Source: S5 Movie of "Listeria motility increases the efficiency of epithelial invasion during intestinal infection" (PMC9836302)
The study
The authors image Listeria (Lm) on explanted mouse and human intestine and build computer simulations, to ask how bacterial motility affects encounters with the epithelium. Lm is cultured at room temperature (Lm-RT) or at 37°C (Lm-37) before use.

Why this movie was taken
It shows the Lm-RT condition on mouse tissue; a companion movie shows Lm-37. Mouse ileum was explanted, opened to expose the luminal surface, given 1x10^8 Lm-RT (murinized Lm, according to the text) and filmed by two-photon microscopy. Green: bacteria (BacLight-Green). Red spots: fluorescent beads added to control for drift. Dim red background: probably rhodamine-dextran in the fluid, as in the matching figure. Dark ovals: villi. Blue/cyan is not explained in the caption; the matching figure uses DAPI for nuclei. Coloured lines are example bacterial tracks, colour-coded by time (Imaris). Single panel; 250 frames, about 0.1 s apart; printed clock (min:sec:msec) 0:00.000 to 0:25.255. Scale bar 50 µm.

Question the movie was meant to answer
How do bacteria grown at room temperature behave near the surface of the mouse intestinal epithelium?

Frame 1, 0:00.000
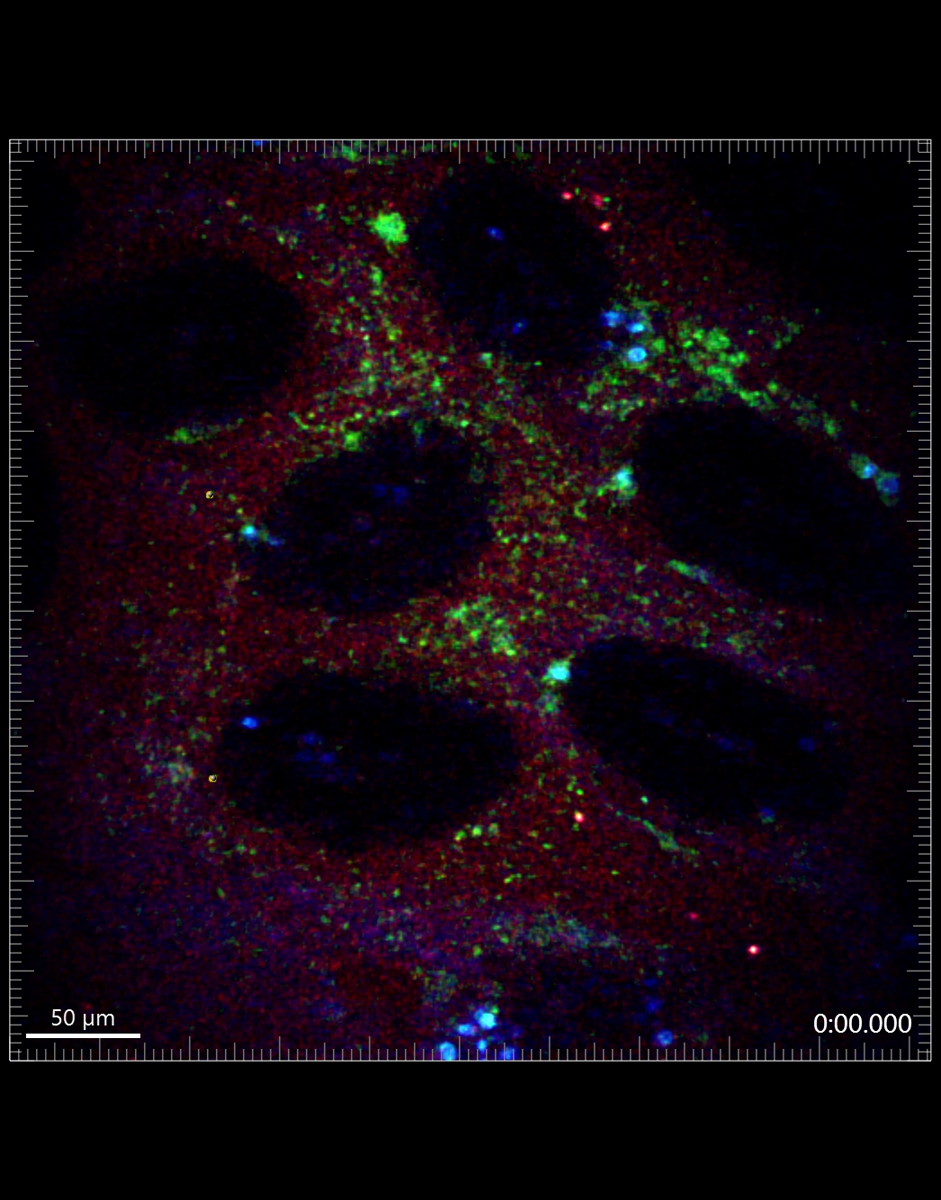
The system is the luminal surface of mouse ileum with *Listeria* swimming or drifting over it. Villi, cut in optical cross-section as ovals up to about 130 µm long, exclude the fluid dye (probably rhodamine-dextran), consistent with an epithelium that still seals tissue from lumen. The space between them is a network of fluid channels, probably holding some mucus, through which bacteria must pass to reach enterocytes. In other work, *Listeria* makes flagella at room temperature but largely represses them at 37°C, through the repressor MogR and its thermosensing antagonist GmaR (PMC3150276). Lm-RT should therefore arrive able to swim. Murinized InlA lets bacteria bind mouse E-cadherin where it is exposed, at cell-extrusion sites (PMC2869327) and around goblet cells, and also N-cadherin on villous M cells (PMC3667765). The experiment asks whether motility shapes how bacteria approach the surface.

At time zero, BacLight-labelled bacteria already fill the channels unevenly, with dense patches between villi and at their margins, while villus interiors are almost free of them. Several bright, probably DAPI-stained bodies sit at villus edges, some overlapping bacterial signal; they could be shed or dying cells with adherent bacteria, though bleed-through is possible. Two example tracks are just starting beside the left-hand villi. One frame cannot distinguish swimming from drifting or stuck bacteria.

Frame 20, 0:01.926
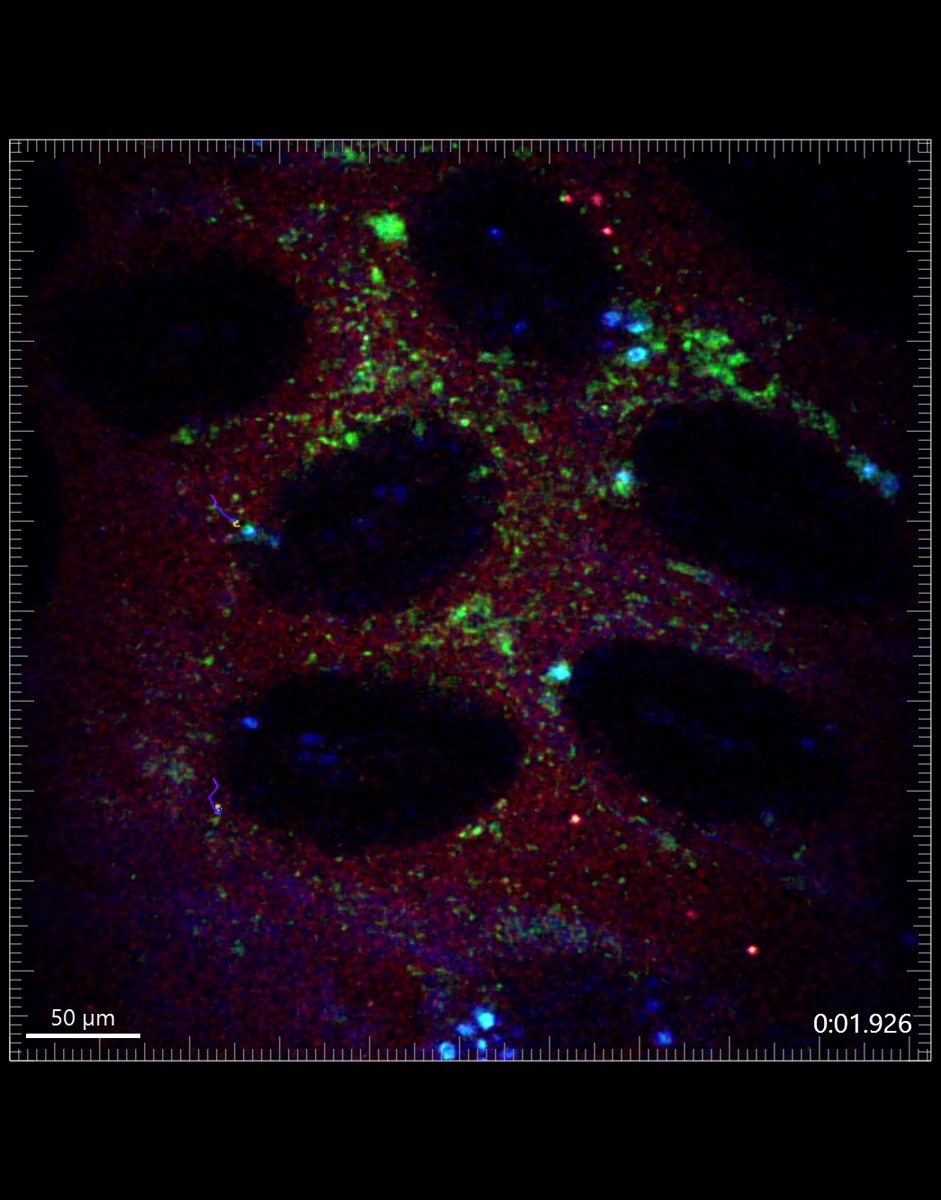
The tracked Lm-RT are moving by flagellar swimming rather than being carried passively, at least for these two examples. In 1.9 s, the bacterium beside the middle-left villus travels about 17 µm on a fairly direct path, ending several micrometres from the bright body at the villus edge. The second, next to the lower-left villus, covers about 13 µm net with a sharp bend while staying close to the margin. Both average roughly 7-9 µm/s, whereas the control beads shift by only about 2 µm or less, so tissue drift cannot explain the tracks. Beads that keep their places may be stuck and then say nothing about flow; better evidence is that the untracked bacteria nearby show no shared drift. The bend could be a reorientation or a deflection by mucus or epithelium.

Elsewhere, individual bacteria in the channels rearrange between frames, but the large clumps and edge-associated bodies hold their places, probably stuck in mucus or to cells. Motile and immobilised bacteria therefore seem to coexist. The approach toward the edge body does not yet show contact or attraction.

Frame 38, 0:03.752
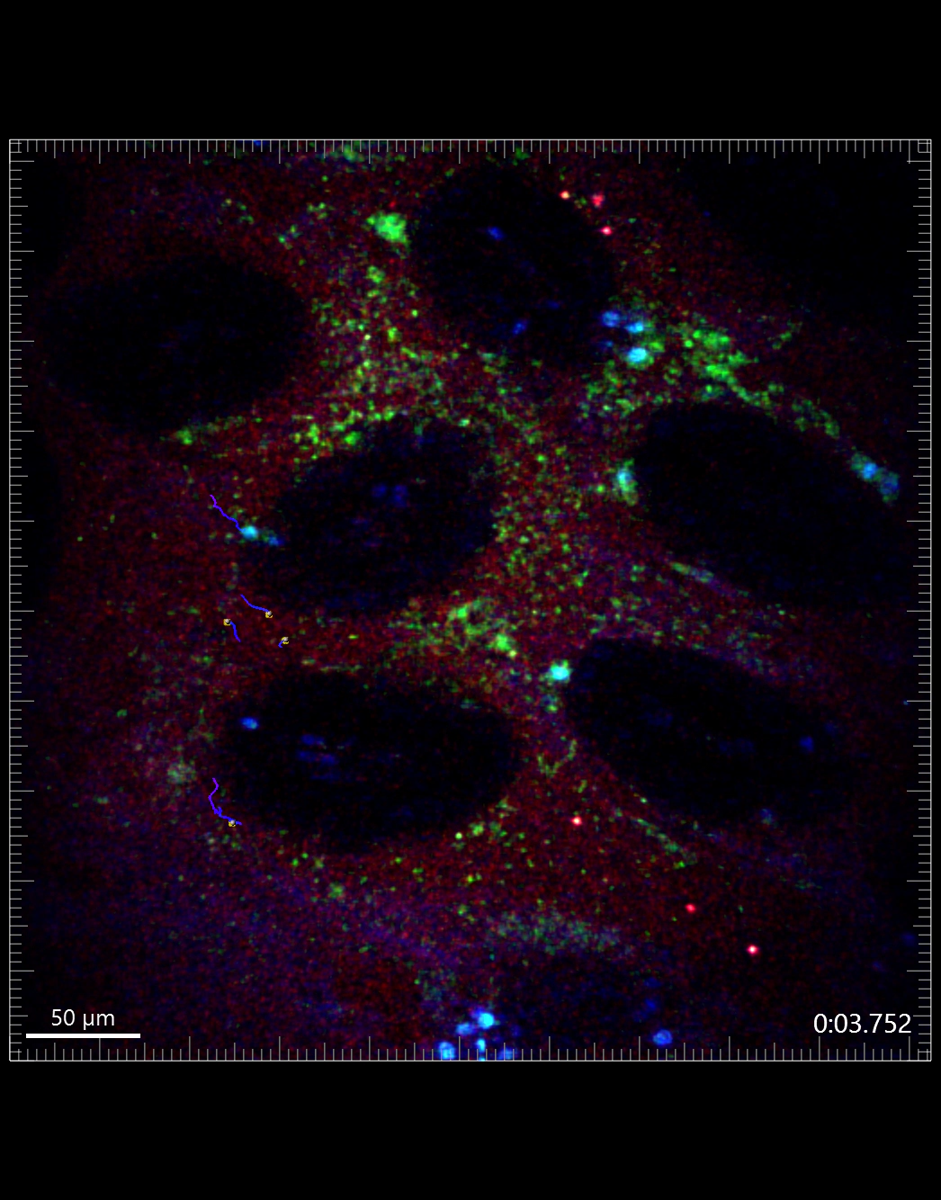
Lm-RT keep swimming actively, and one now explores the villus surface instead of simply bouncing off it. The bacterium at the lower-left villus lingers near its earlier bend, then runs on around the curved margin and doubles back slightly, ending about 8 µm from its last position. In other bacteria, hydrodynamic and steric interactions hold swimmers near surfaces; that could be happening here, though one projected track cannot prove it.

The first bacterium reaches the bright edge body by about 2.2 s, and its track ends there by 2.5 s. It may have adhered, but the body's signal could hide it, or it could have left the focal plane.

Three newly tracked bacteria appear in the channel between the two left-hand villi. One runs about 14 µm at roughly 20 µm/s beneath the middle-left villus, away from the edge body and tangential to the epithelium, which stays about 10 µm off. Another moves about 10 µm in nearly the opposite direction, away from the lower villus, and the third has only begun. Simultaneous opposed paths in one channel strengthen the case for self-propulsion over flow, while the almost stationary beads exclude tissue drift. The large clumps stay put.

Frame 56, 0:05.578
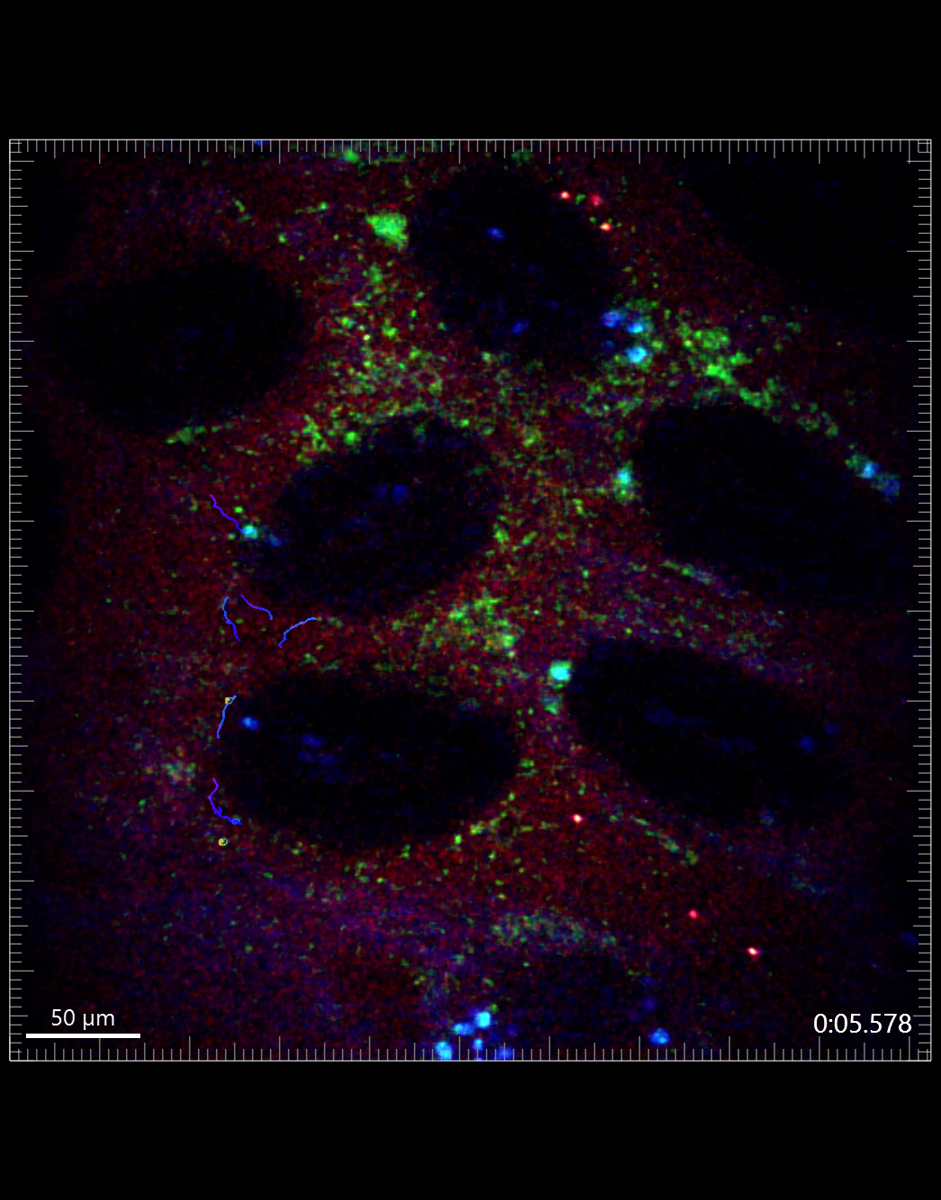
Individual Lm-RT keep swimming along villi and through the channels, and a second swimmer now follows an epithelial margin. Starting around 3.9 s, a newly tracked bacterium runs about 20 µm in 1.5 s along the left flank of the lower-left villus, keeping within about 5 µm of the border. It then doubles back about 4 µm, repeating the trace-and-reverse pattern seen lower on the same villus. This fits surface-guided swimming with occasional reorientation, but doesn't establish binding to a receptor.

In the channel above, one bacterium extends its path to about 20 µm before its track ends around 4.6 s. Another curves over a similar distance toward the underside of the middle-left villus, ending about 7 µm from its margin near 5.1 s. Sustained runs at roughly 10-14 µm/s in different directions again favour flagellar propulsion over flow, and the beads, which move only a few micrometres at most, show that the tissue is not drifting.

These short tracks probably end because swimmers leave the thin optical plane, so disappearance near a villus is not evidence of adhesion. The large clumps still hold their places, probably trapped.

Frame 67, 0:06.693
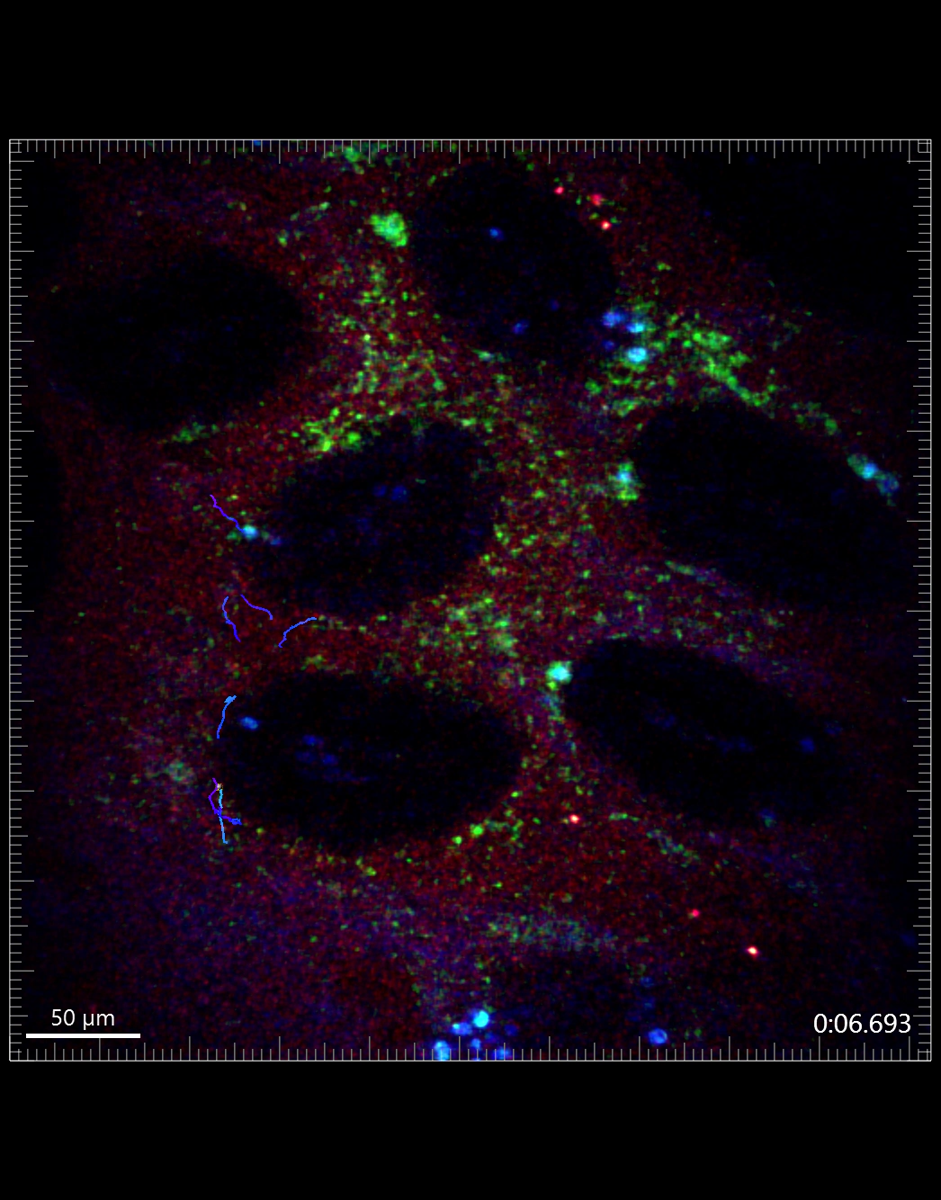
A third Lm-RT now swims along the left flank of the lower-left villus, against the direction of the first bacterium tracked there. It comes in from the channel below the villus and runs about 25 µm in roughly 1.1 s (about 22 µm/s) on a nearly straight path, crossing the earlier bacterium's track. Opposite travel along the same margin argues against a current sweeping bacteria around the villus, and the beads again shift only about 3 µm or less. The path is largely tangential to the epithelium, so self-propulsion may carry bacteria past many enterocytes without leading to attachment.

The swimmer higher on this flank stops progressing after its reversal, jittering within about 5 µm until its track ends. Mucus trapping, brief tethering or repeated reorientation could explain this, and the movie cannot yet separate them. The large clumps and edge-associated bodies keep their places, so the motile and immobilised populations still coexist.

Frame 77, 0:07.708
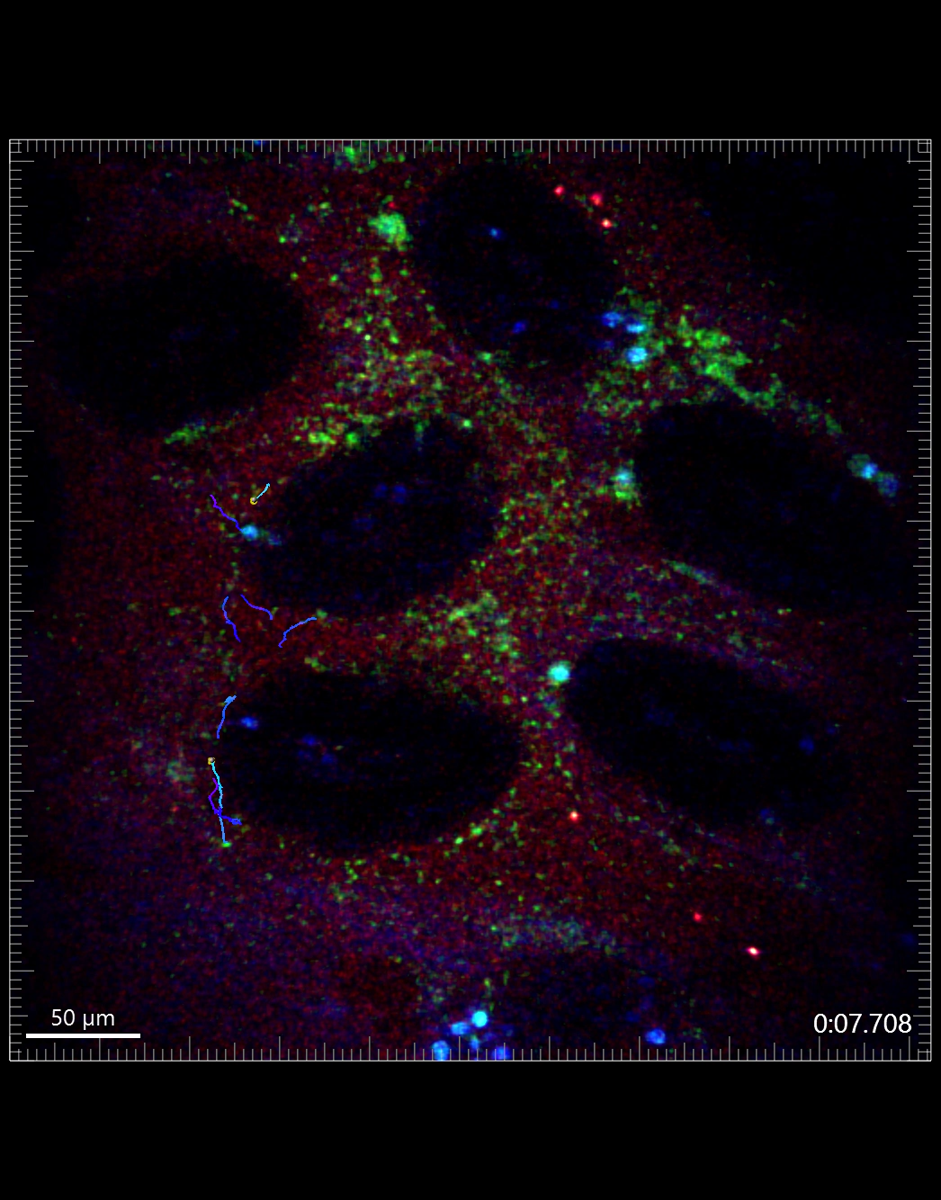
Lm-RT keep patrolling the villus margins, and the swimmer on the left flank of the lower-left villus continues its run without turning back. It adds about 12 µm in 1 s, slower than its earlier 22 µm/s, and has now covered some 35 µm along the epithelium. Mucus drag, contact with the surface or motion out of the optical plane could explain the slowing. It has not stopped, so nothing yet indicates attachment.

Around 7.2 s a newly tracked bacterium appears on the upper-left flank of the middle-left villus and swims about 10 µm beside it in half a second. Its nearly 20 µm/s run brings it closer to the bright edge body, but still more than 10 µm away, so any targeting is speculative. The two swimmers travel in roughly opposite directions while the beads shift only about 2 µm or less, again favouring self-propulsion over flow. The large clumps and edge bodies remain in place.

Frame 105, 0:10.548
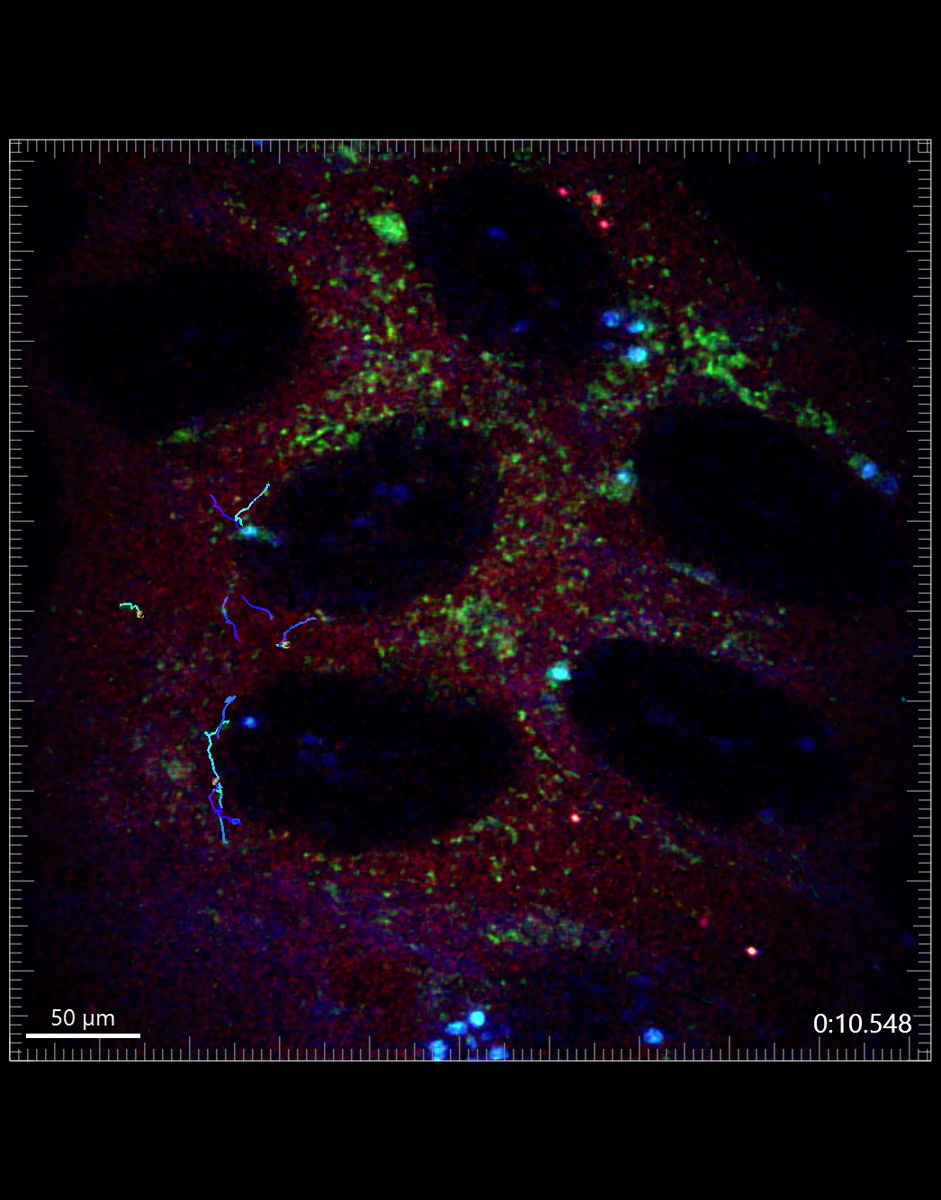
The Lm-RT are still swimming along the epithelium, and two runs that had been tangential now turn toward it. The bacterium beside the middle-left villus continues about 10 µm along its flank, then bends sharply and moves roughly 4 µm to the border of the bright edge body, arriving by about 8.8 s, when its track ends. Because an earlier tracked swimmer ended at the same body, capture there is more plausible than it was in the last note. If the body is a shed or dying cell, exposed E-cadherin could hold InlA, but chance encounter, mucus trapping and the choice of example tracks remain alternatives.

The swimmer on the lower-left villus adds about 12 µm, pauses near 8.4-9.1 s, then veers some 13 µm inward. It reaches the border of the dye-free villus, a few micrometres from a second probably DAPI-stained body, and hovers there for about 0.4 s until its track ends near 10.1 s. After about 60 µm of travel, it has sampled much of this flank and made one close approach, but contact is not resolved. Another bacterium, in the open channel to the left, covers about 10 µm in half a second. Most beads shift only about 2 µm, and the large clumps stay trapped.

